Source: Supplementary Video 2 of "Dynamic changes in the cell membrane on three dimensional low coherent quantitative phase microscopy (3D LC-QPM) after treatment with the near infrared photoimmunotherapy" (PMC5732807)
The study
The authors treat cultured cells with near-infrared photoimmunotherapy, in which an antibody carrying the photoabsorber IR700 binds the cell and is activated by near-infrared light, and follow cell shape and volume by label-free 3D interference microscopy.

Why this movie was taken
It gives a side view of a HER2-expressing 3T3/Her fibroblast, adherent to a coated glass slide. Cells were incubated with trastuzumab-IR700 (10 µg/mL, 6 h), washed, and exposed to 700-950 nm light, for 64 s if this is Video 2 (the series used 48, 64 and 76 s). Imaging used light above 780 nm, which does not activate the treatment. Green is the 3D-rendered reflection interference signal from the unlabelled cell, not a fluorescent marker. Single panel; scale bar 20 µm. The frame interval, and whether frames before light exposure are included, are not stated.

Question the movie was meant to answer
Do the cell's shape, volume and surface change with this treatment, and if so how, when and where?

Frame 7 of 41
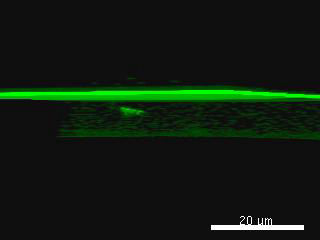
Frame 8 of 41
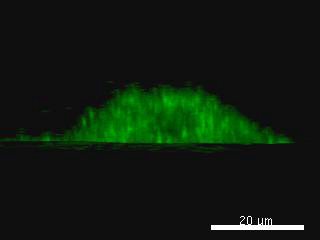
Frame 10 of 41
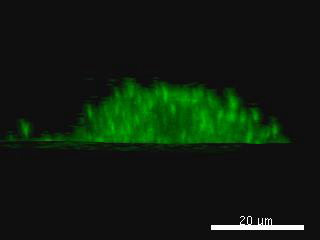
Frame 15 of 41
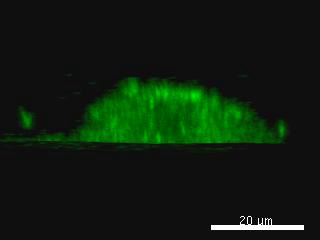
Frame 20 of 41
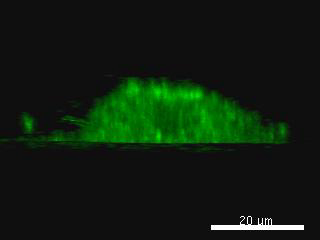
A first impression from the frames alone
Organelle-scale motion runs down gradually after the swelling, over many frames. Frames show: the grains are redrawn almost every frame in 1-4, still change in 8-11, and from about 17-22 the same reflectors hold their positions to the end. Earlier notes report frame-to-frame core similarity rising from about 0.45 to 0.8 and then 0.93, with slide reflections no steadier. Knowledge: such fluctuations depend partly on motors and ATP. Inference: interior arrest lags the main swelling, so it could act as a label-free clock for loss of energy, cytoskeletal failure, or gelation of cytoplasm after ion entry. The staged slowing suggests a process such as ATP run-down or calcium-driven crosslinking, not instant fixation.

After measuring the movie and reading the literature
Cell interior stills minutes after swelling ends
In all three light-treated cells filmed, the structures inside kept shifting for minutes after the cell stopped swelling and only gradually settled into a nearly fixed pattern; why they settle was not tested.

What is missing comes first: no unlit or fixed cell was filmed and there are only three or four baseline frames, so the cause is untested and spontaneous quieting is not formally excluded.

What is seen is solid. The first reader thought that the grains inside this cell go on changing after it swells and then come to rest. I compared the fine core pattern between neighbouring frames. Before light most of it is redrawn (correlation 0.39, 0.27, 0.06). After light the similarity climbs from 0.50 to 0.85 over frames 8-20 and stays near 0.86. At about 25 s per frame, inferred from the timed panels, the outline settles in 50-100 s but the interior only at 270-390 s. In 3 of 3 cells, one per dose, the similarity keeps rising after the outline is flat, wherever the box is placed.

Whole-cell deformation, weak signal and slide instability do not produce this. Sudden arrest fits worse than a gradual rise in all three cells, though in this movie two steps fit almost as well as a smooth curve.

Several results narrow the claim. The 48 s cell is more restless just after light than before, so only 2 of 3 cells are quieter at once. Similarity over three frames dips in all three after the outline shrinks slightly. The slide image in this movie changes across the light gap, so its before/after jump is weak evidence; the 76 s movie is cleaner (0.12 before, 0.49 just after, 0.84 late). The pattern is not truly held to the end: frame 23 correlates 0.49 with the last frame. There is no dose law.

The likeliest reading is that active stirring fails with the membrane and the leaking remains then relax and settle. Energy loss, crosslinking and passive settling are not separated. A 'label-free clock' is therefore an idea, not a finding.

The source paper reports volume, rupture time and rupture site, and no internal motion, in its text, Figures 1-3 or supplement. The principle is known: dynamic OCT reads falling fluctuation as cell death over hours in spheroids (also 24, 33). What is left as new is the minutes-long time course in three photoimmunotherapy-treated cells and its lag behind swelling. The decisive test is the same measurement in unlit, fixed and detergent-opened cells, with an ATP sensor and an impermeant dye alongside.

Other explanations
1. End of swelling alone: adds to the first 100 s in main (flow 0.4-1.5 px/frame), but C1 and C3 rise after area is flat in 3 of 3 and registration gains nothing. About 10% as the whole cause. Slow internal deformation too fine for registration is not excluded; it belongs to the relaxation reading.
2. Scan, averaging or rendering changed at the light gap: real concern for main before/after (slide changes), not for the continuous rise after frame 8 or for the 76 s cell. About 7%.
3. Spontaneous quieting of any observed cell: not formally excluded, no unlit movie. Baselines show no quieting (0.39, 0.27, 0.06; 0.12, 0.14, 0.11; 0.52, 0.43) but are only 3-4 frames. About 8%.
4. Gelation or calcium crosslinking as the dominant cause: compatible, untested; continuing slow drift argues mildly against a firm gel. About 15%.
5. Instant fixation by light: rejected in 3 of 3 (single step loses).

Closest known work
Nearest: PMC8606131 (opened): dynamic OCT of tumour spheroids; low fluctuation and slow decorrelation read as necrosis, spreading over 20 h. Same principle; differs in tissue versus single cell, hours versus minutes, drug or starvation versus photoimmunotherapy.
PMC13139614 (opened): dynamic OCT shows drug effects before volume changes; low-dynamics regions matched propidium iodide in its earlier work. Here the order is reversed: volume first, stillness later.
PMC10918170 (opened): review; fluctuations partly ATP-dependent, fall with a glycolysis inhibitor, used for viability.
PMC12384366 (opened): full-field OCT of single HeLa cells in ethanol necrosis over minutes; shape, leakage, adhesion; fluctuation imaging named as future work.
PMC13184561 (opened): timing of swelling and rupture after photoimmunotherapy; no internal motion in the passages retrieved.
PMC10505213, PMC10858208 (not opened): spheroid drug response by decorrelation.
Left as new: the minutes-scale time course in single photoimmunotherapy-treated cells, and its lag behind swelling, in three cells.

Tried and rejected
Local registration (no gain). Loss of signal or texture (flat). Single step (loses in 3 of 3); two steps not clearly rejected in main. Depth order: none consistent in main and 76 s; lowest third later in the 48 s cell, possibly slide glare. Dose ordering: tau 295, 131, 183 s is not monotonic, intervals overlap, one cell each; dropped. Uncorrected 48 s baseline (0.77-0.85) was inflated by static haze, so row means were removed; even uncorrected, it dips after light (0.73). Slide as control: saturated static line in the 48 s movie (1.0 throughout), one 76 s strip erratic, other strips steady.

